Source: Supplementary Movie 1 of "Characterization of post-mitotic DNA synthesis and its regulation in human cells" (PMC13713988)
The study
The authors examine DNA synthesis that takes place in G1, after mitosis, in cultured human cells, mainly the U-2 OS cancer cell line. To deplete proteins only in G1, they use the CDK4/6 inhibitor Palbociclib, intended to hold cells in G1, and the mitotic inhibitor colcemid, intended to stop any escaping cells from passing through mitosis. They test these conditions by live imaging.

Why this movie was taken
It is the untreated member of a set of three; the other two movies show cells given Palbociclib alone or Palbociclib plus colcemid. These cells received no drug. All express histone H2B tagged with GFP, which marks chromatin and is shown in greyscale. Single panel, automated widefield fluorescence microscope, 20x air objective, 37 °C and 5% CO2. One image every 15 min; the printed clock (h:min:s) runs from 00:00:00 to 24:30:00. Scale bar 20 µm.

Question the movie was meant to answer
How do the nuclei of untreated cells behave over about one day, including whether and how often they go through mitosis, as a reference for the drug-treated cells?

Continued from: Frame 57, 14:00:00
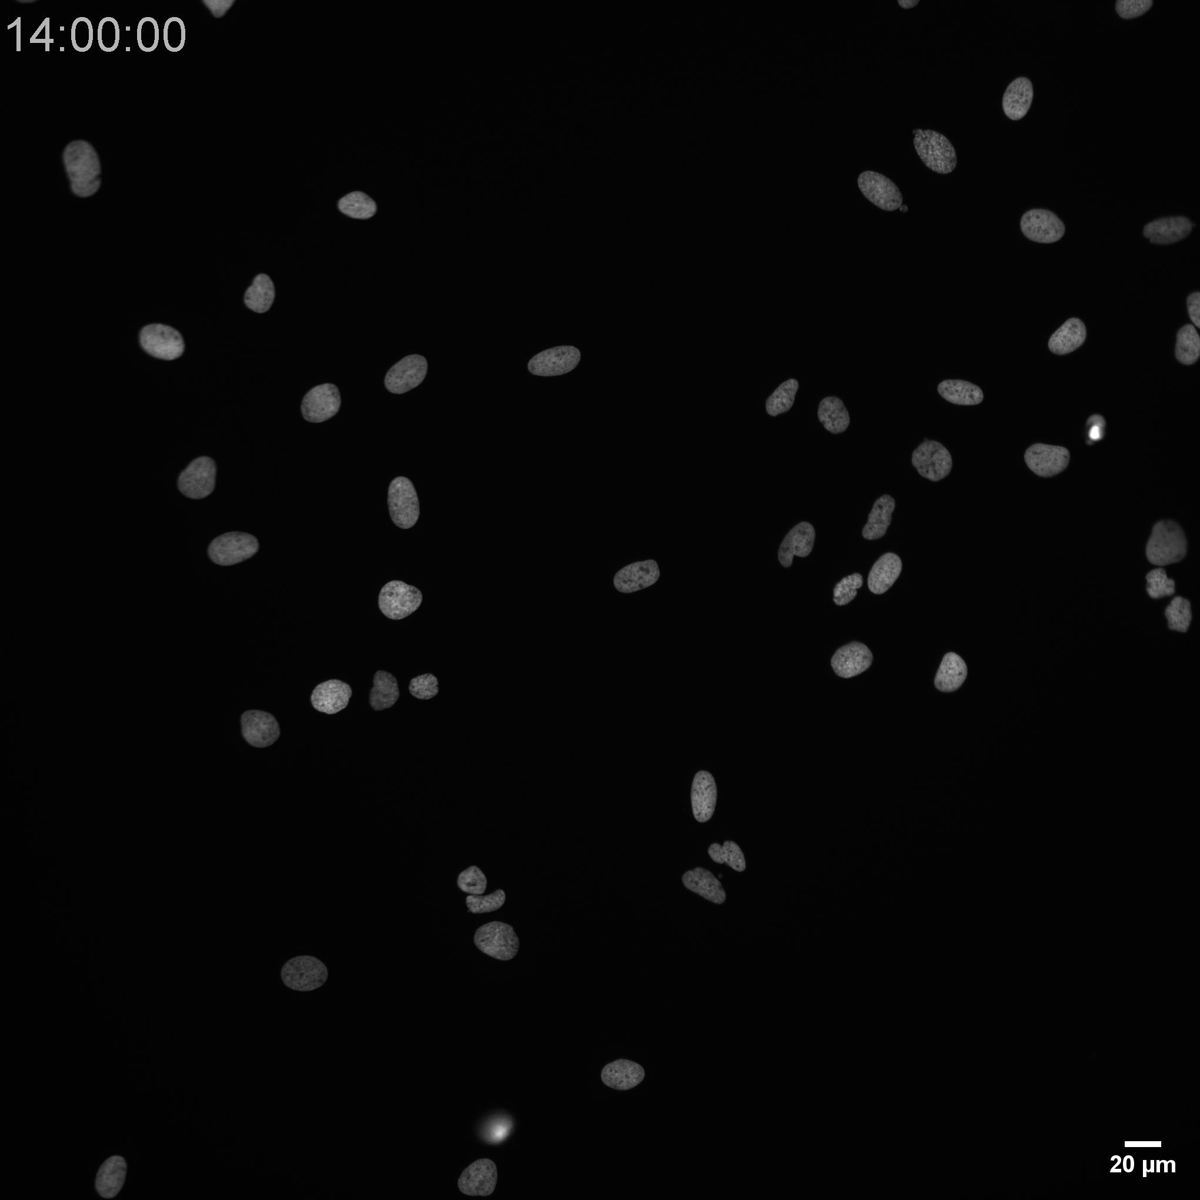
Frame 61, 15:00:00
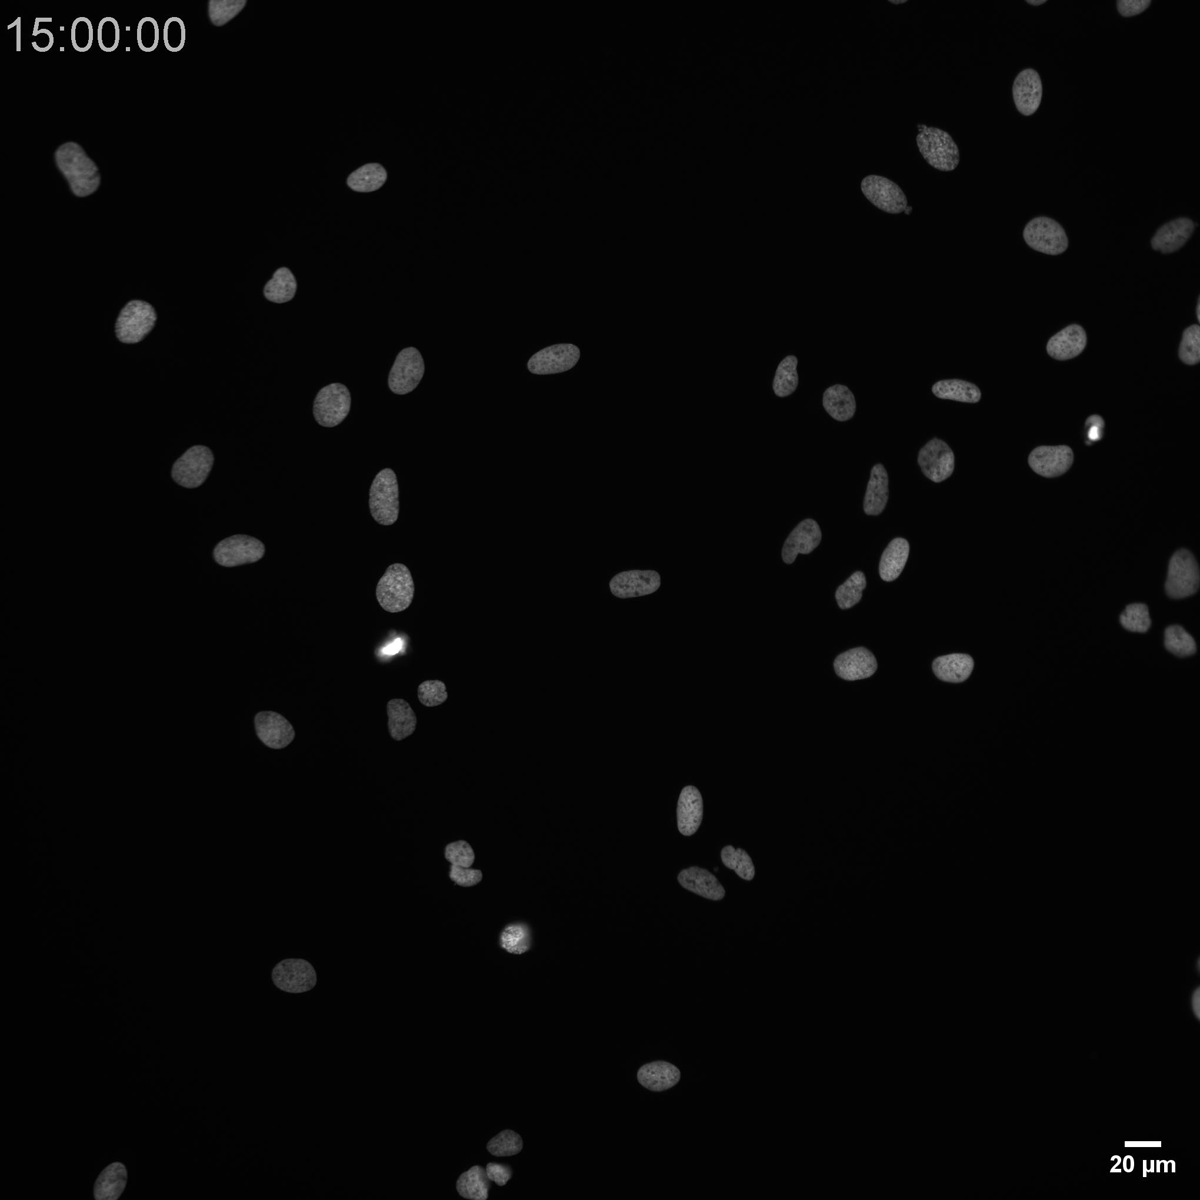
The untreated population keeps dividing: the lower cell completes about the ninth division as two more cells enter mitosis. The lower cell's defocused chromatin was indeed a rounded mitotic cell, which excludes detachment by death. Its chromosomes part by 14:15, only about 30 minutes after rounding was first seen, so its spindle checkpoint was probably satisfied quickly. The sets dim by 14:45, and by 15:00 the decondensing daughters lie about 17 µm apart.

Left of centre, a bright, granular nucleus, probably G2 or prophase, is still intact at 14:45. By 15:00 its H2B forms a compact chromosome mass about 29 µm away, so the envelope has presumably broken down as the cell rounded and shifted. The large nucleus below the fifth cell's pair becomes round, bright and grainy in the same step, consistent with late prophase or prometaphase.

That pair separates to about 18 µm, then draws back into near contact, so a binucleate cell remains possible. The right-of-centre sisters reach about 57 µm apart.

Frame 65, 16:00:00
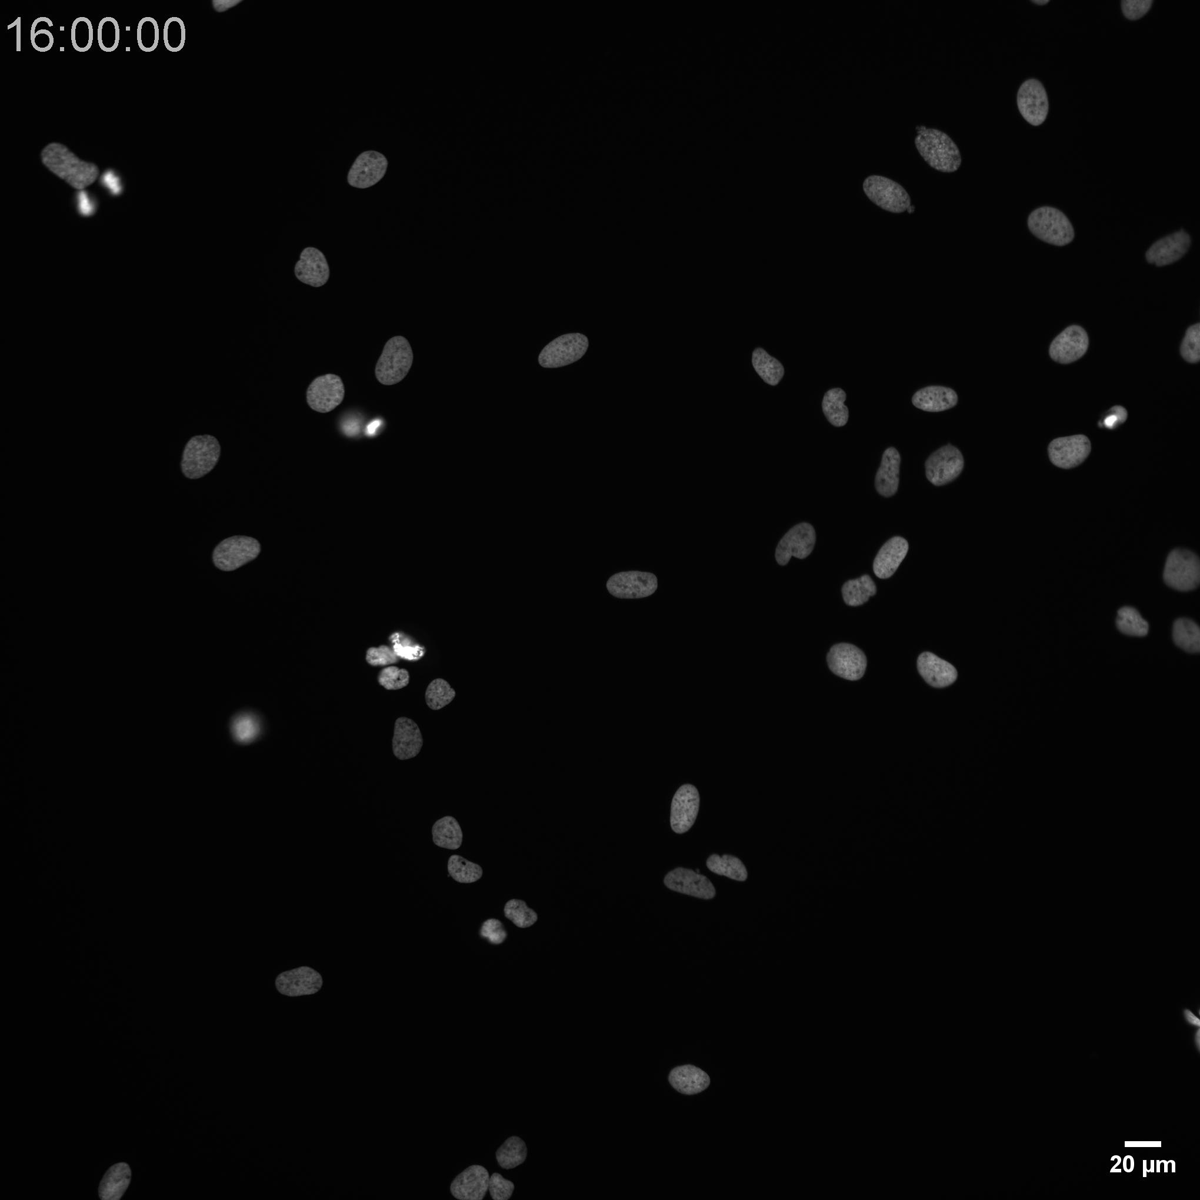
Mitosis peaks in the untreated population: three cells separate their chromosomes, bringing the count to about twelve, and three more appear to enter. Left of centre and below the fifth cell's pair, plates at 15:15 part by 15:30 and decondense into daughters about 14 and 18 µm apart. The lower cell went from a round, grainy nucleus to anaphase in 30 minutes, so its kinetochores probably attached quickly. An upper-left cell rounds up by 15:15, shifting its chromatin about 55 µm, and reaches anaphase by 15:45.

Two granular left-of-centre nuclei were in prophase. One condenses into loose, bright chromosomes by 16:00; the other's chromatin moves about 43 µm by 15:45, then appears as one sharp and one defocused body, probably tilted anaphase. A third, lower-left cell becomes a defocused blob, probably rounding for mitosis.

Such clustering among neighbours suggests shared ancestry, though chance remains possible. The fifth cell's nuclei now lie about 22 µm apart, making a binucleate cell less likely.

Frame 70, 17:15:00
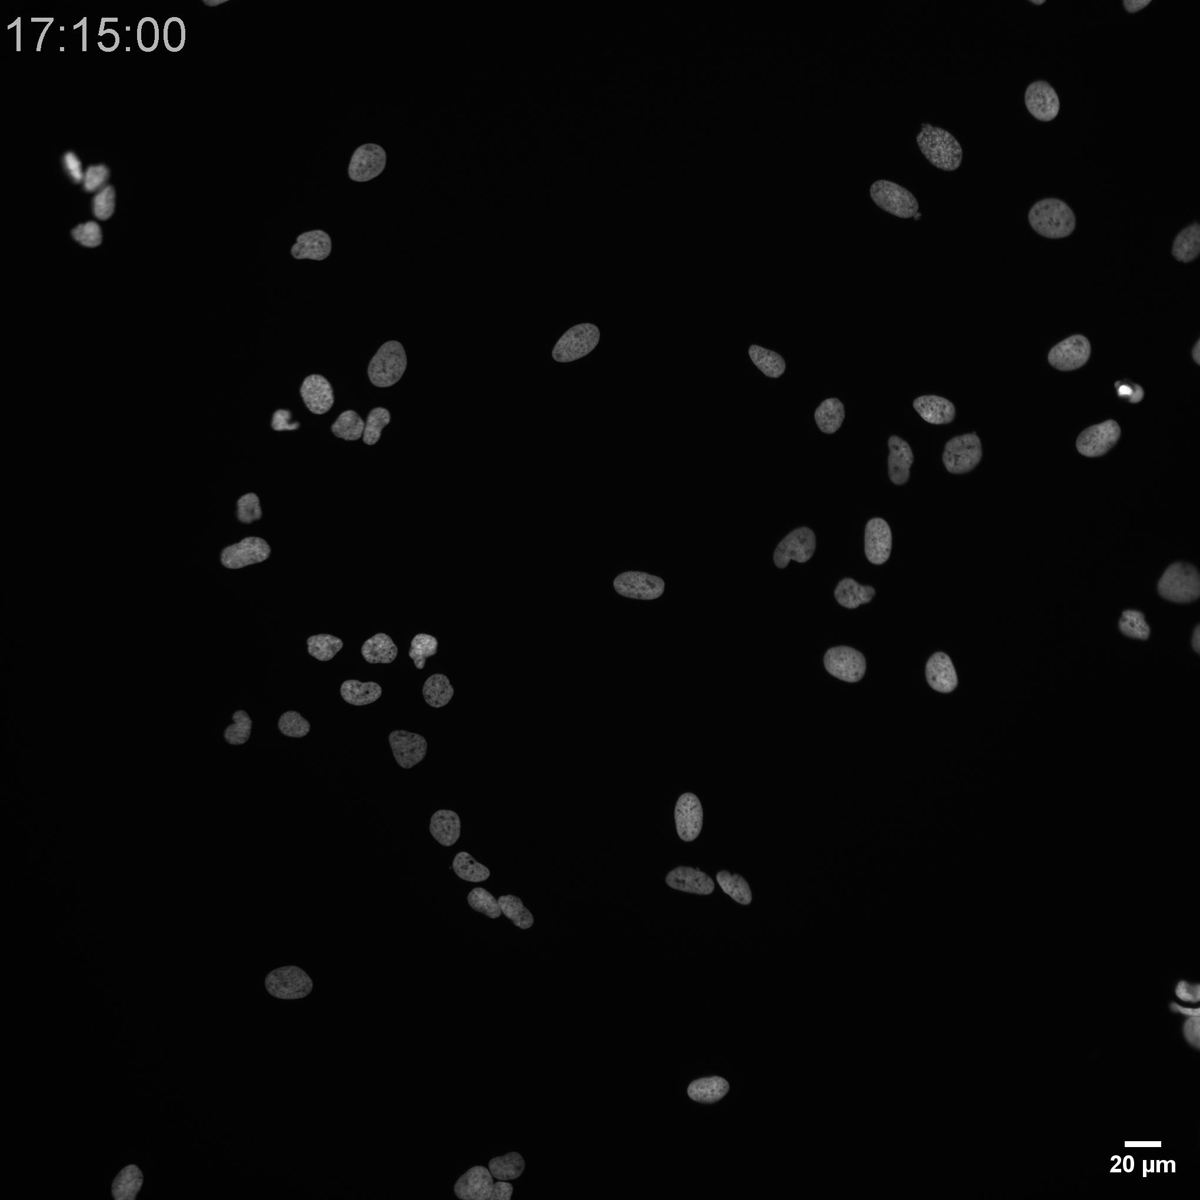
The mitotic wave carries on: five untreated cells separate their chromosomes, bringing the count to about seventeen. The left-of-centre cell with loose chromosomes aligns a plate at 16:15 and splits it by 16:30. Its neighbour's sharp and defocused bodies become two decondensing nuclei, confirming tilted anaphase, and the lower-left blob was likewise a rounded mitotic cell, its sets clearly parted by 16:45.

Two nuclei still unbroken at 16:15 reach anaphase by 17:00. In both, envelope breakdown, chromosome attachment and checkpoint release probably fit within about 45 minutes. One divides beside the recent upper-left sisters. The other, farther down the left side, has chromosome sets about 33 µm apart at 17:00 and crinkled daughters about 53 µm apart at 17:15; spindle elongation probably begins this, and respreading daughters crawling apart extend it.

No metaphase plate is visible at 17:15, but the wave need not be over: an oval upper-left nucleus beside two lobed newborn ones has become brighter and coarser, probably in prophase. The fifth cell's nuclei, now about 25 µm apart, still favour completed cytokinesis. The pyknotic body and micronuclei persist.

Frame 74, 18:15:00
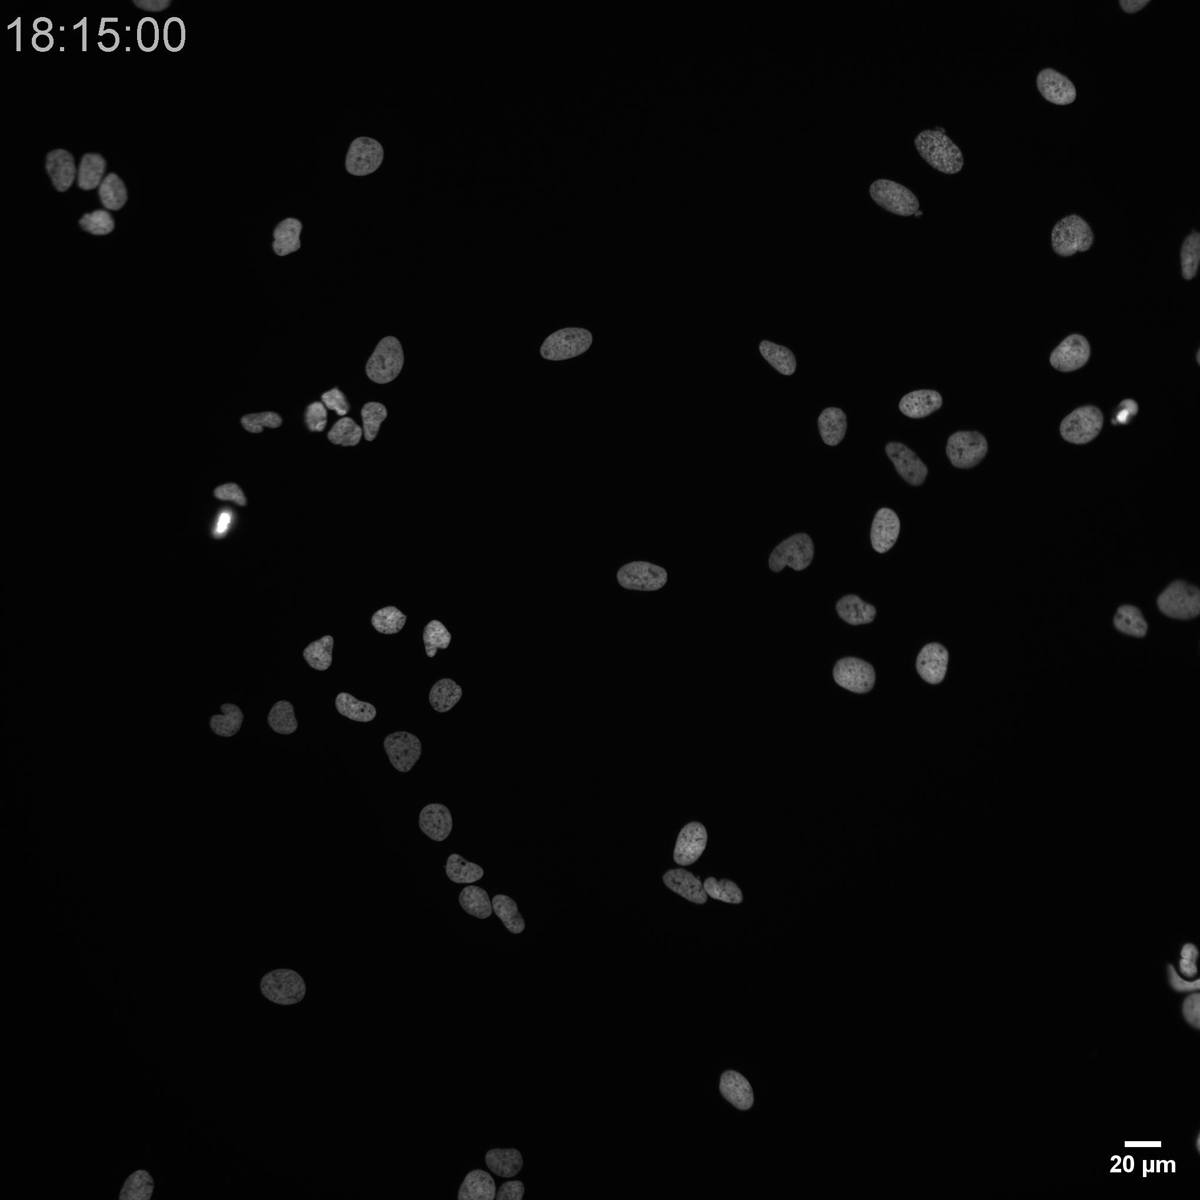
The mitotic wave continues in single cells: one untreated cell completes about the eighteenth division and another reaches metaphase. On the upper left side, the oval nucleus beside two lobed neighbours becomes still brighter and coarsely granular by 17:30, probably late prophase. By 17:45 its chromosomes form a plate, so envelope breakdown, spindle capture and alignment took about 15 minutes. The sets part by 18:00, and crinkled, already dim daughters lie about 14 µm apart at 18:15. Its spindle checkpoint was probably satisfied with little delay.

Farther down, a granular nucleus still looks intact at 17:45, becomes loose, bright chromosomes at 18:00 and forms a plate by 18:15. The adjacent newborn nucleus flattens into a cap, probably squeezed by this rounding cell, and its separation from its sister falls from about 53 to 43 µm.

The upper-left cluster's newest nuclei dim and become smoother ovals, consistent with early G1 decondensation. The pyknotic body and micronuclei persist.

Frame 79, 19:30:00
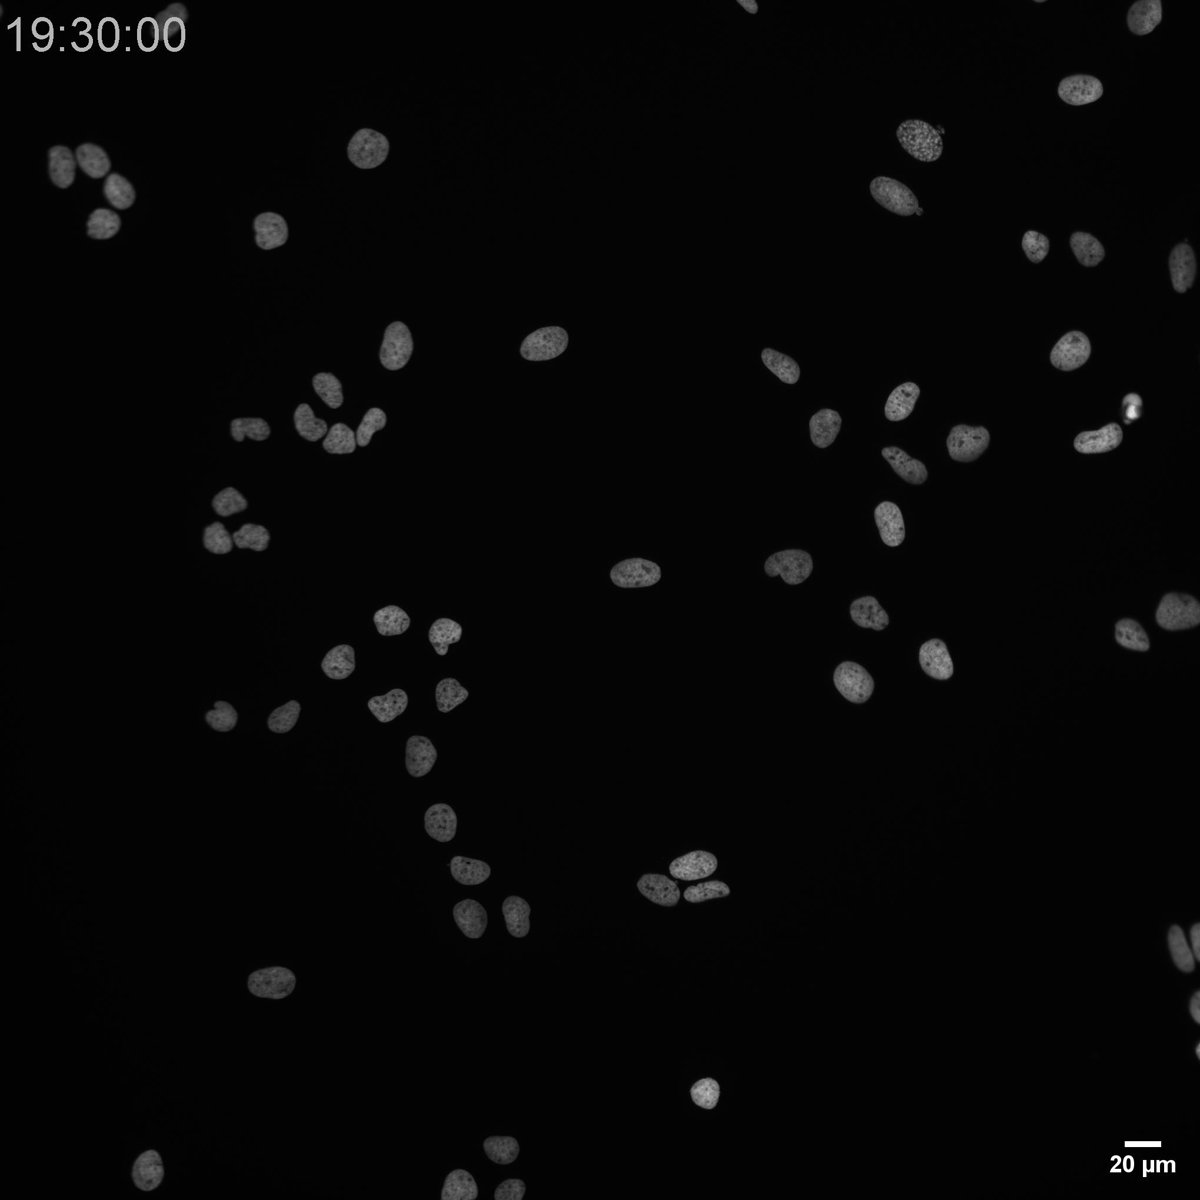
The untreated population completes about two more divisions, bringing the count to roughly twenty. The left-side metaphase plate splits by 18:30 and its sets are dim by 18:45; by 19:30 the daughter nuclei lie about 19 µm apart. The neighbouring cap-shaped nucleus regains a fuller outline, which supports squeezing by the rounded mitotic cell.

An upper-right cell goes faster still: its notched nucleus looks interphase-like at 18:15, its chromosomes are condensed at 18:30, form a plate at 18:45 and part by 19:00. Envelope breakdown, spindle attachment and checkpoint release probably fit within 45 minutes. Its daughters, already decondensing at 19:15, reach about 29 µm apart as the cells probably respread and crawl.

The nucleus beside the pyknotic body elongates and bends, probably under mechanical strain. A lone nucleus near the lower edge becomes smaller, brighter and angular by 19:30; early condensation or cell contraction could explain this. The upper nucleus with a micronucleus keeps coarsening slowly, as it has for several hours, without forming chromosomes. That fits a long G2 or drawn-out prophase, and means a coarse texture alone does not say how soon mitosis will start.

